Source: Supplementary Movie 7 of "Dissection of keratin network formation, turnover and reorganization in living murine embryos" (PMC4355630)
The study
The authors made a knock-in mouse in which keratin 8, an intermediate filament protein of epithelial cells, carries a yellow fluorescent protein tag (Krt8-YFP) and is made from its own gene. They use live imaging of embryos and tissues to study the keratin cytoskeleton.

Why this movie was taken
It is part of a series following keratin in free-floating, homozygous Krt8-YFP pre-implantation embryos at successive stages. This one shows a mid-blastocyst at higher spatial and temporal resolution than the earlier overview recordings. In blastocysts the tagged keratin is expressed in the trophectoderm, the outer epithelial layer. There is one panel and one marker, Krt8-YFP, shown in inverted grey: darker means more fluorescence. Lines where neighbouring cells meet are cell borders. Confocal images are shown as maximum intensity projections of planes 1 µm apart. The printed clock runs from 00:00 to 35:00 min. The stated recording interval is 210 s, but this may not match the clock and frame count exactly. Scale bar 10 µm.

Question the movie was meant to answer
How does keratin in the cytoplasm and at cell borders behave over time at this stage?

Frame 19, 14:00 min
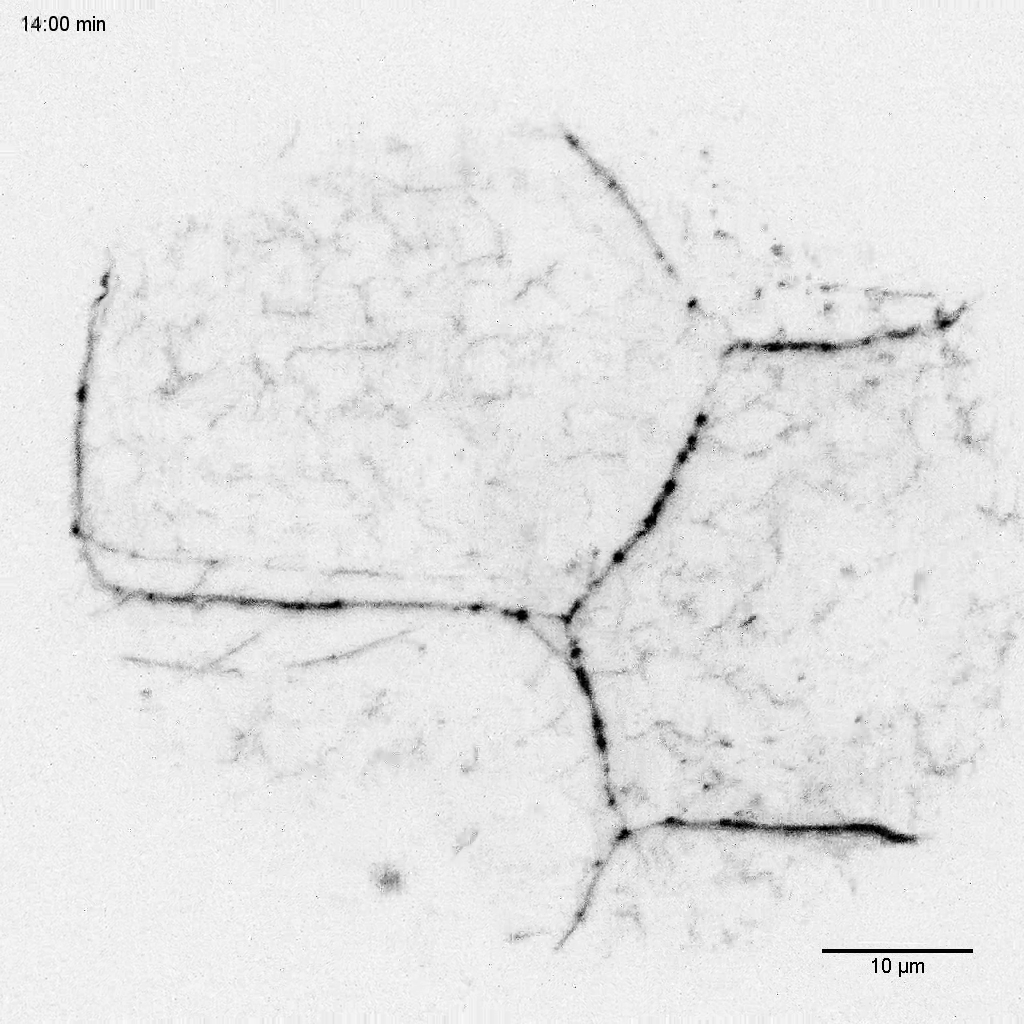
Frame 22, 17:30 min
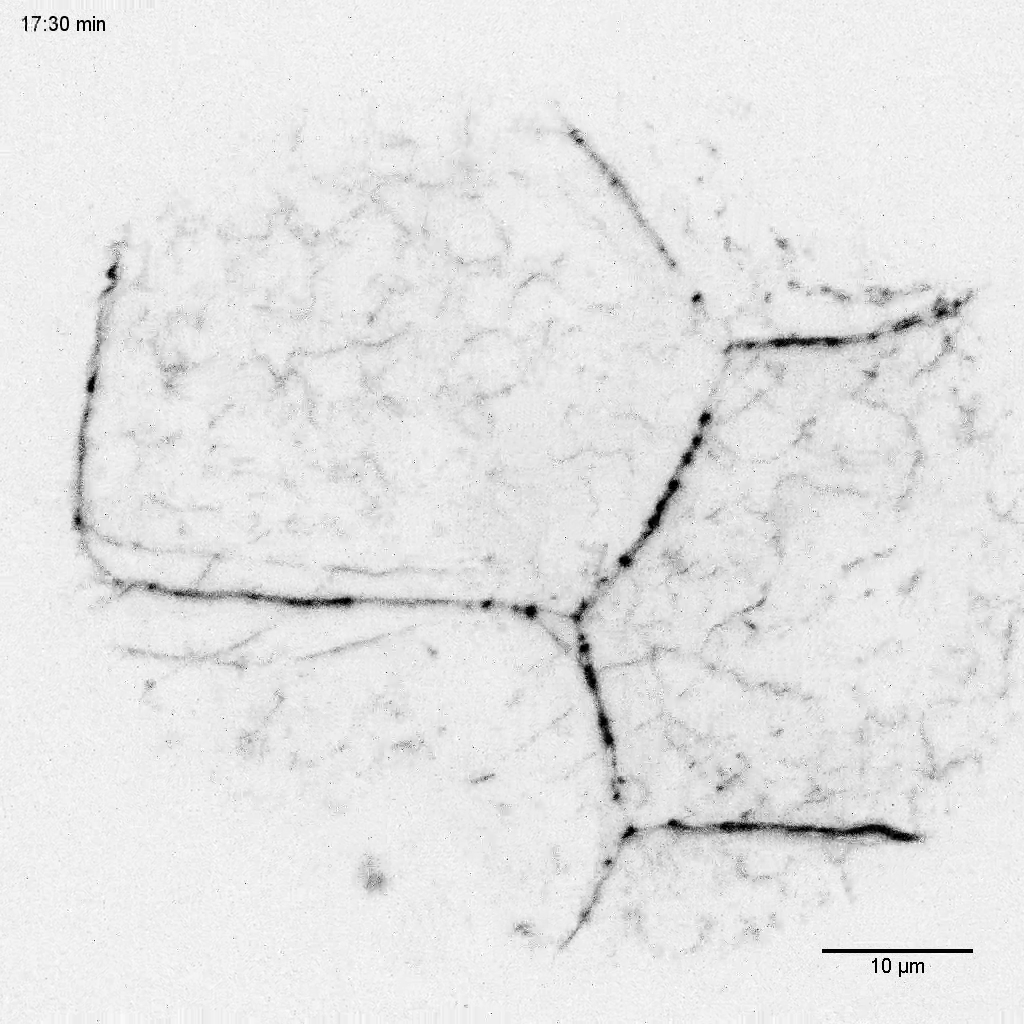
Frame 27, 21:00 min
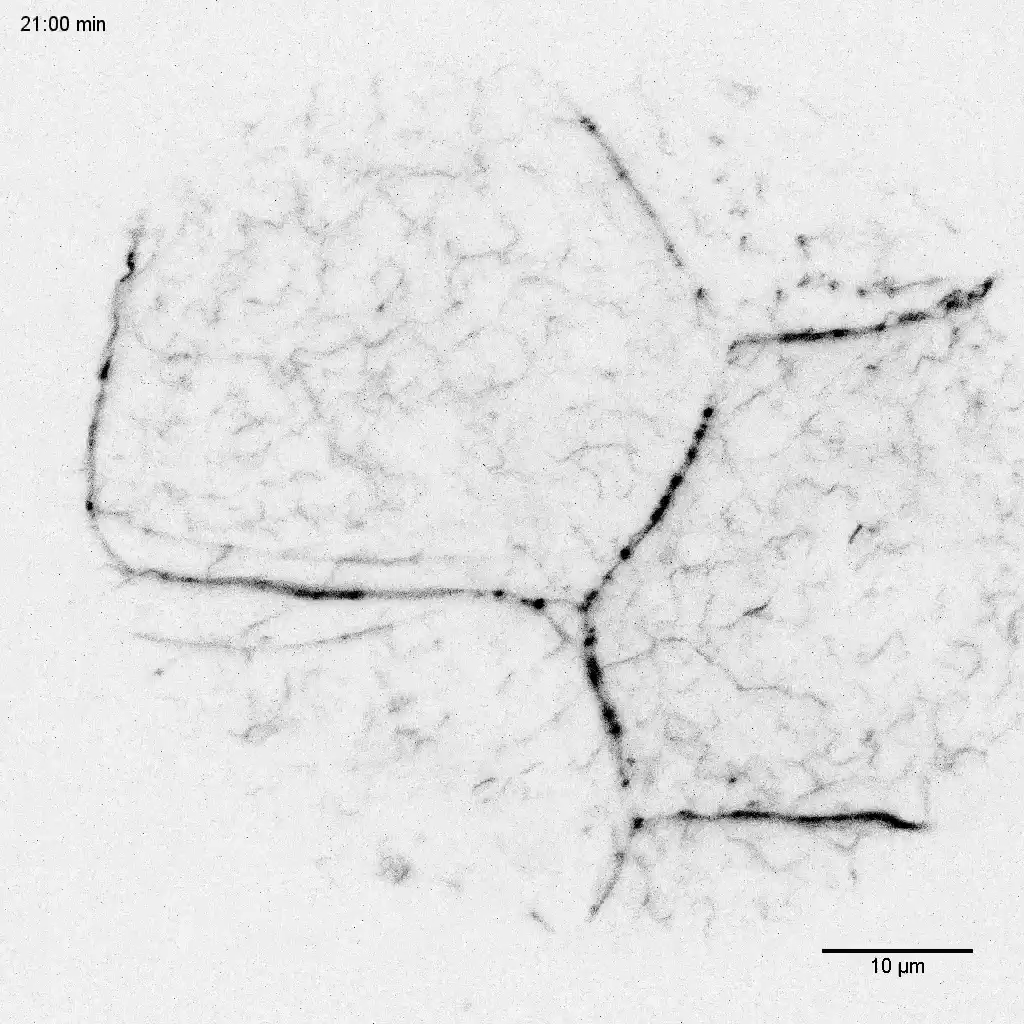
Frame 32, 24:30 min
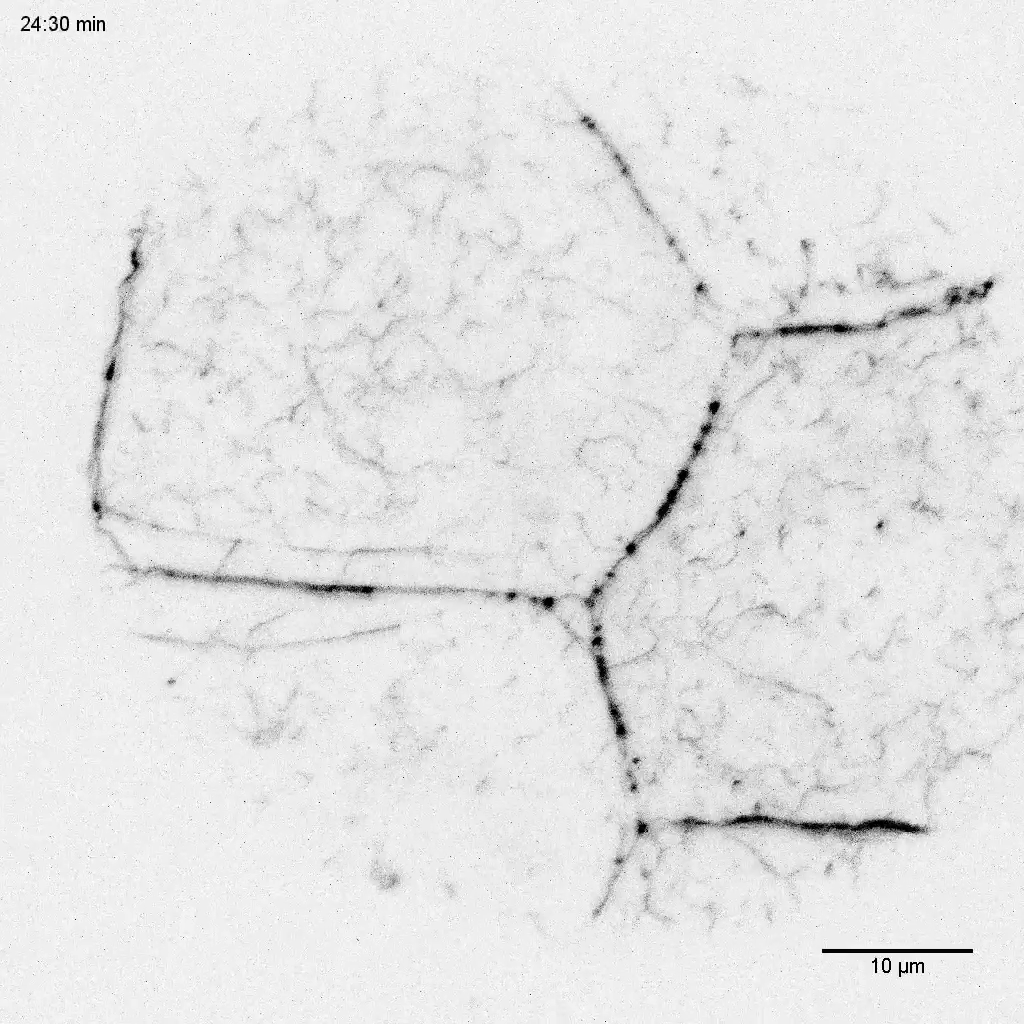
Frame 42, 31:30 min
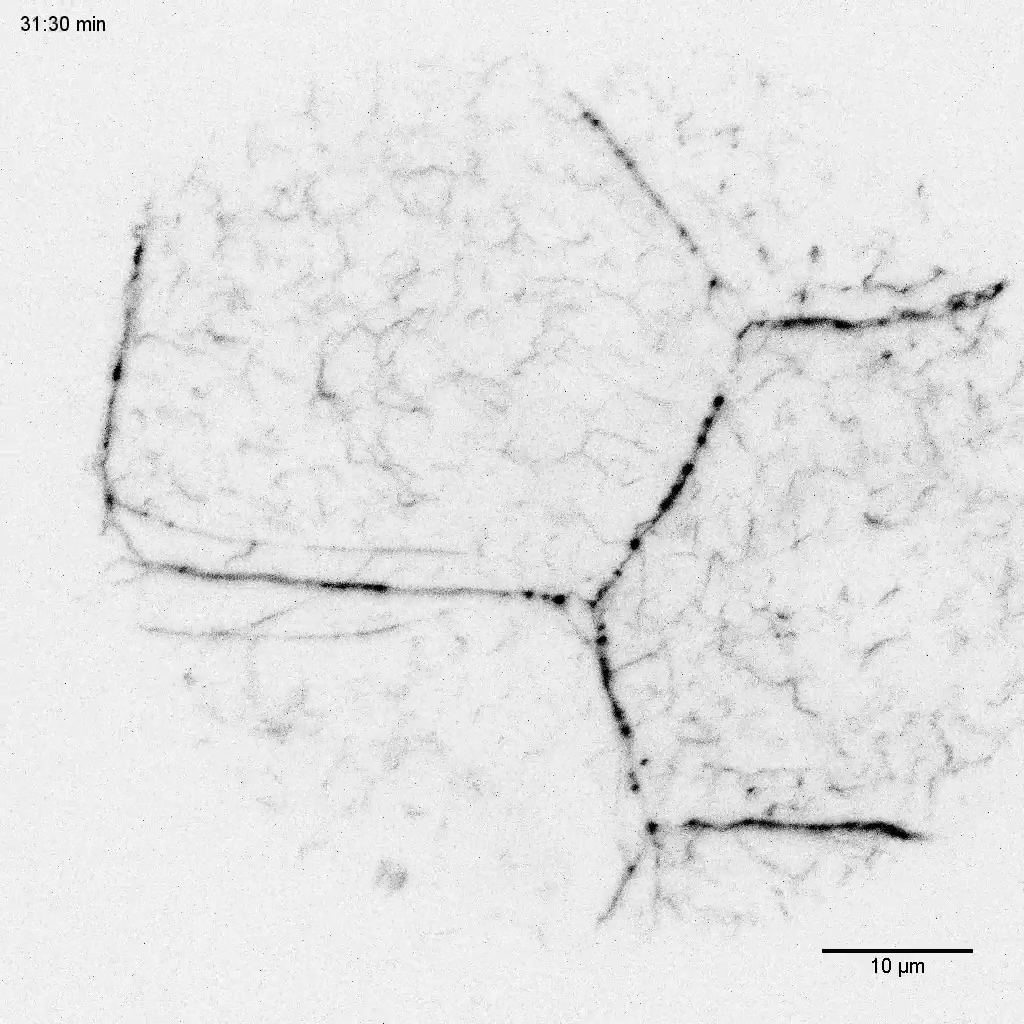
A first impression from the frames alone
A keratin dot seems to leave the junction line and move into the right-hand cell. Seen: near the lower end of this border, keratin lies roughly in line with the junction until about 14:00. At 17:30 the spot is more complex, with small dots and a faint ring-like outline. From 21:00 two separate dots are visible, and the upper one sits off the line joining its neighbours. My contact-sheet estimate of the offset is about 0.5 µm at 21:00-24:30, 0.9 µm at 31:30 and 1.1 µm at 35:00. It stays compact and keeps its place along the border. The notes treat border dots as stable in order and on the junction, so this is an exception. Inference: it could be junctional keratin detaching or being internalised, a cytoplasmic particle held beside the border, or a dot at another depth separated by tilt of the membrane.

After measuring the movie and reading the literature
Keratin dot was already beside the border
A small keratin dot that seemed to detach from a cell border in a mouse embryo was already about 0.7 µm beside that border in the first image and ended close to where it began, so the movie does not show it leaving the border.

The first reader saw a keratin dot leave a trophectoderm cell border and move about 1 µm into the right-hand cell. The late drift is real, but the starting point is wrong. Depth, membrane position and desmosomal content cannot be tested in this projected, one-channel movie, and there is only one such dot.

The movie holds 11 real images, 3.5 minutes apart. Just above the lower three-cell corner the junction carries two persistent dots, and a third spot lies to their right. From 17.5 to 35 min it moves from 0.41 to 1.05 µm off the junction axis, uncertainty about 0.06 µm, matching the reader's estimates.

However, a spot is already off the line, on the same side, at 5 of 5 time points up to 14 min (0.54 to 0.96 µm). It slides about 1.65 µm down the border, becomes a dim curl at 10.5 and 14 min, is compact again at 17.5 min, then moves back up and out. Relative to four junction landmarks it strays by up to 1.69 µm, yet at 35 min it is only 0.23 µm from where it began; line dots treated the same way differ by up to 0.42 µm. There is therefore no measurable net departure. The two line dots keep their spacing and do not dim as the spot brightens.

The favoured reading, at about 55%, is a keratin particle wandering beside the border. Its median step, 0.38 µm, is typical of other spots in that cell, and the paper says such particles move at random. Against it, returning to the start is unexpected for random motion, and identity through the two dim images is inferred. A fixed satellite dot with another particle passing by would explain the return. Fig. 6b shows desmoplakin-positive keratin dots about 1 µm from a border, and in Movie 9 dots drift off a rotating border beside a dividing cell, as tilt in a projection could produce. Release of a new particle near 17.5 min remains possible but less likely; the same group reported keratin particles emanating from juxtamembrane keratin in late blastocysts (PMC7010626). Desmosome internalisation, known from calcium-depleted cultured cells (PMC4188543), is untested here.

Off-line dots were seen by eye in 2 of 3 other movies. Unprojected stacks, a membrane marker, desmoplakin co-imaging and faster sampling would decide. The observation is partly right; departure from the junction is not supported; interest is low.

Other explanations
1. A fixed satellite dot beside the line, at another depth on a tilted side membrane and possibly desmosomal, with a different particle passing at about 7 to 17.5 min: about 30%. FOR: return to the starting place; 1 µm planes projected; Fig. 6b shows keratin/desmoplakin dots about 1 µm off a border; in Movie 9 a faint dot goes from the line at 25 min to about 2 µm off at 75 min as the border rotates (read off axes). AGAINST: at 3.5 and 7 min the spot is compact yet already displaced 0.73 and 1.00 µm. The depth itself cannot be tested.

2. A new particle released from the junction near 17.5 min, when the spot is nearest (0.41 µm): about 12%. FOR: outward drift to 1.05 µm; PMC7010626 reports particles emanating from juxtamembrane keratin. AGAINST: an off-line spot precedes it; no line dot dims.

3. Internalised desmosome: about 2%. No marker imaged; no line dot lost.

4. Noise or file artefact: about 1%. Compact and far above background at 9 of 11 time points.

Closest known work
PMC7010626 (opened), nearest: same mouse line, late blastocysts. Keratin particles emanate from the juxtamembrane keratin-desmosome scaffold, stay attached or are released, and elongate; adjacent planes were checked. Same: mobile keratin beside border dots. Differs: filamentous, later stage, and border origin was seen.

PMC4355630 (source, opened): random particle motion and stable border dots in this movie.

PMC4188543 (opened): half-desmosome internalisation in cultured cells after calcium removal, with desmosomal markers. Differs: induced, in culture.

Left as new: nothing established; at most one unexplained spot near a mid-blastocyst border.

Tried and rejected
An automatic near/far count of off-line dots was discarded: the border skeleton had spurs and gaps and the count missed this dot at most time points, so rarity is not measured. Bleaching or display change was rejected: the corner dot stays at 9370 to 10141. Rigid movement with the junction was tested and rejected for 3.5 to 31.5 min, but not for 35 min against 0 min; at 31.5 min the margin is small (0.57 against a control of 0.40).

